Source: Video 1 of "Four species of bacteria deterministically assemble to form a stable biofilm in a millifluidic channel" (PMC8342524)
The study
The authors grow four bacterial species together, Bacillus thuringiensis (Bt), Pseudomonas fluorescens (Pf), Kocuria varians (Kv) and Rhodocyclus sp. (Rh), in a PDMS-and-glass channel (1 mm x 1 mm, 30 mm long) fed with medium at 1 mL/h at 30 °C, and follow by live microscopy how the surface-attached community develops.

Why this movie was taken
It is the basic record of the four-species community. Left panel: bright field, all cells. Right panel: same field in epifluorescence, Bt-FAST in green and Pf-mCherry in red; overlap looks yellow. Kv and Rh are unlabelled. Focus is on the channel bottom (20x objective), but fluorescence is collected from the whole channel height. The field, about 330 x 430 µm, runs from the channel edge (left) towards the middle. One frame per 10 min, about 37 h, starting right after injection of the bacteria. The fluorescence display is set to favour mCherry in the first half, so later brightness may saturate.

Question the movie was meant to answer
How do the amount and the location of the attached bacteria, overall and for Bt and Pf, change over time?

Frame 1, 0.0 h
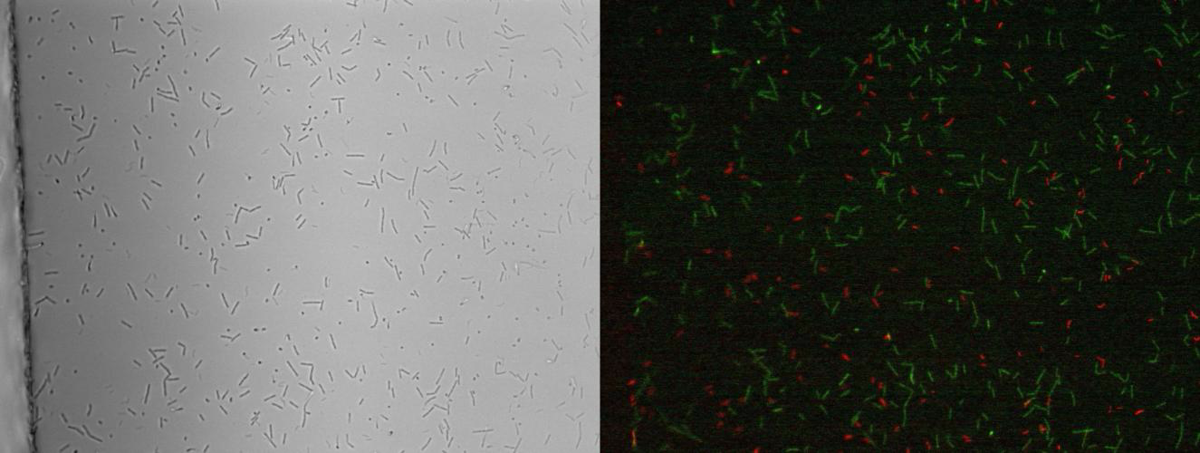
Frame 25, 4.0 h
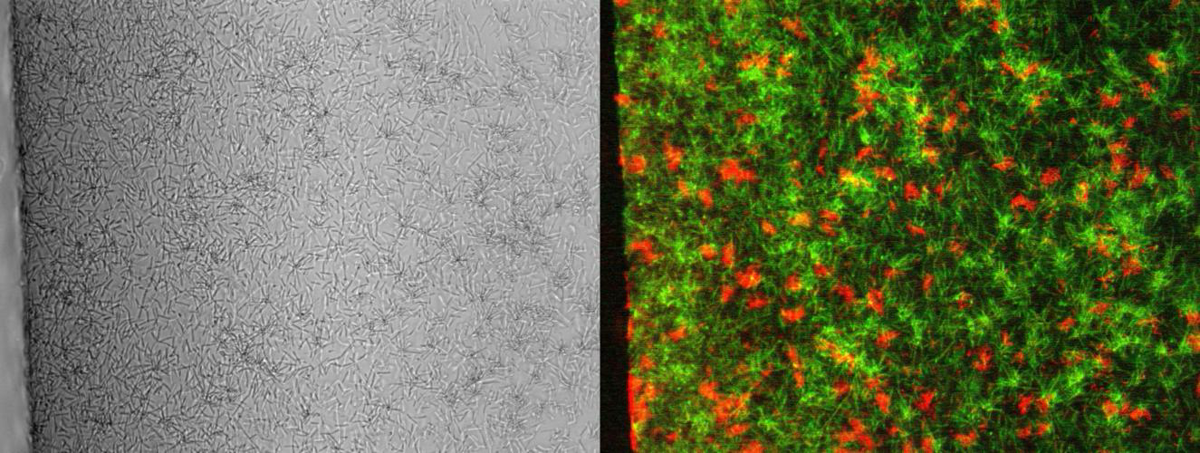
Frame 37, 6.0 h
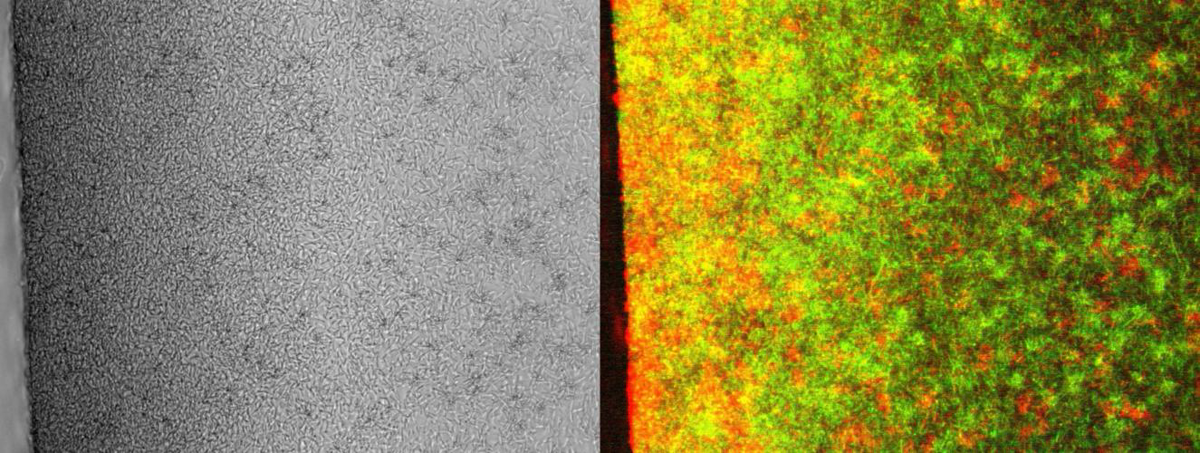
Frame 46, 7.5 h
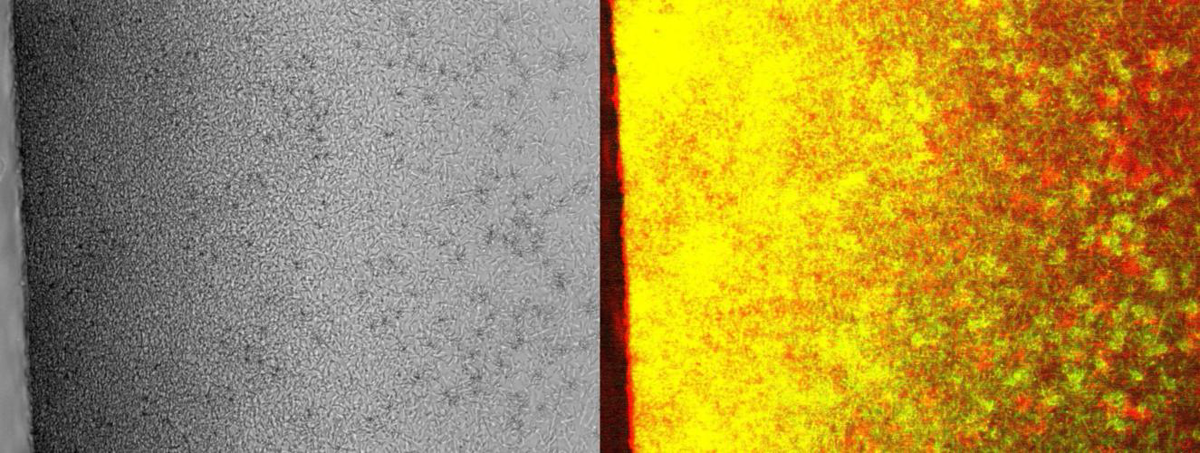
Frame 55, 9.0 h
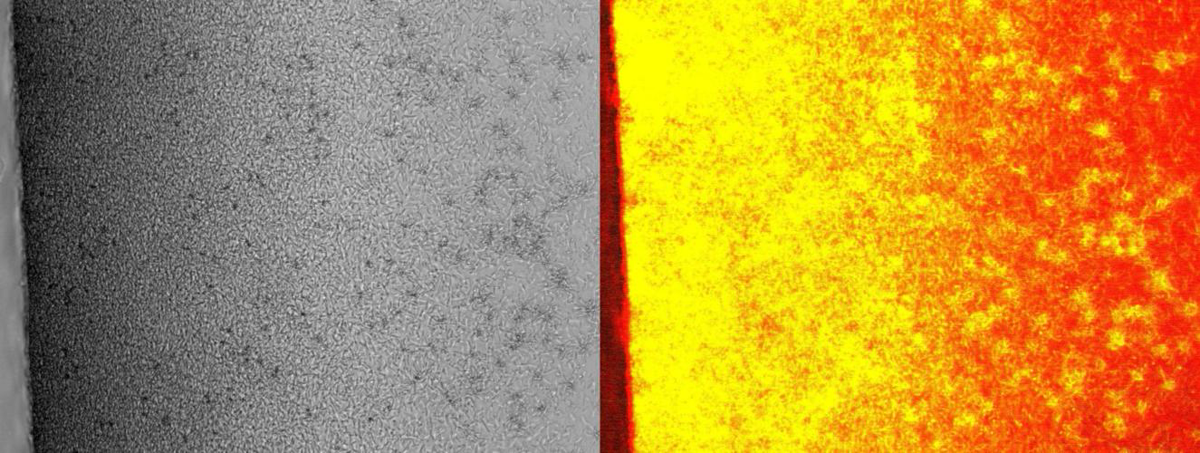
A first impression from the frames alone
Bt rods gather into star-like asters centred on unlabelled cells, probably Kv. Seen: the dots carry neither label and start without extra Bt. By 2-4 h Bt rods radiate from many of them, and earlier measurement found almost twice the Bt signal of random spots. Also noted earlier: Bt alone makes no such stars at this age. Radial rods suggest pole-first adhesion to a partner cell, a contact-based interaction between species that the background does not mention. Inference: the dots are mostly Kv, and polar contact is read only from rod orientation. Alternatives are Rh seen end-on, debris, or Bt clumping on matrix deposited by the partner.

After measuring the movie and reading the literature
Bacillus rods form stars around Kocuria cells
Between about one and three hours after seeding, rod-shaped Bacillus cells gather around most of the stationary round cells on the channel floor, very probably Kocuria, often in star shapes, as the authors themselves report.

The first reader was right about the picture and its meaning, but the authors had already reported both.

Not every dot becomes a clear star. Of 93 unlabelled dots that could be measured, 62 had gained more Bacillus signal at 2 h than nine-tenths of random spots, and 86 were above the random median. Taken one by one, only 26 of 93 had a clearly radial arrangement at 3 h, though about 9 were expected by chance. A test on single rods was inconclusive because touching rods merge. Pole-first contact is therefore an average tendency, visible in crops, and not a measured rule.

The gathering itself is firm. Signal at the dots is about twice that of random spots from 2 to 3 h. Early Pseudomonas cells and early Bacillus rods attract nothing extra. Dots are also more radial than random spots equally rich in Bacillus. A small natural control points the same way: six dots left the floor within half an hour, and none of these six places gained Bacillus, while 62 of the 87 that stayed did. The effect spans the field and is not stronger toward mid-channel.

A second four-species recording shows stars from about 1.5-2 h, though without bright field its centres cannot be seen. Bacillus alone, one movie, shows none, and its clumpiness does not rise; that movie is dim.

The centres are very probably Kocuria. They look like the cocci in the Kocuria-only movie, and 65 of 93 remain dark in place at 9 h. The other 28 may be hidden, gone or something else. Rhodocyclus moves from frame to frame. No label, bead control or adhesin was available, so cause and molecule are untested, as is the share of capture and growth.

The source paper names the structure: Bacillus asters around Kocuria after about two hours, and a 'specific Bt-Kv physical interaction' confirmed in the two-species mix. Figure 6a shows rods radiating from a Kocuria cluster, Figure 8 compares mixes, Supplementary Figure 7 shows no such contact between Pseudomonas and Kocuria, and Supplementary Video 4 carries the aster in its title. Bacillus cereus was already known to coaggregate with other genera.

What remains is a per-dot count and a slow start of roughly 0.5-0.8 h. An apparent early avoidance of the dots vanished once random spots were chosen in the same way. The finding is real, explained and already in the paper.

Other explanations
Rh as the centre: about 2%; Rh move between frames (Fig. 7f) while 87 of 93 dots stay through 0.5 h. Inert debris as passive trap: about 2%; no bead control exists, but the authors' Bt-Kv pair makes asters. Bt self-clumping: about 1%; no enrichment at early Bt rods and none visible in Bt alone. Bt held by matrix deposited around Kv instead of by the cell wall: not excluded, a variant of the same association. Display or bleed-through artefact: excluded, seen separately in bright field and in FAST-only Video 4.

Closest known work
PMC8342524 (source; opened, passages and figures): same species, structure, time and name. Left as new: only a per-dot count and time curve. PMC3988075 (opened, abstract and introduction passages): Bacillus cereus G5 coaggregates with 19 of 21 water strains; same idea, different partners, bulk assay, no asters in what I read. PMC11024912 (opened, keyword passages): Kocuria salsicia raises cell numbers of three dairy partners including Bacillus licheniformis; no contact structure in the passages read. PMC9446765 (not opened, abstract only): plaque corncobs, cocci around filaments, the reverse geometry.

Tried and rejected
Early Bt depletion at dots (ratio 0.84 at 0 h): withdrawn, a selection effect; with Bt-free random spots it is 1.12. Fluorescence radial score: spoiled by glow. Blind aster detector: did not separate Video 4 from Bt alone. Single-rod angles: inconclusive, touching rods merge. Persistence against its own random 90th percentile: 65 of 93 at 9 h and 41 of 93 at 18.4 h, weaker than the authors' claim, which runs the other way, from 30 h clusters back to 10 min cells.

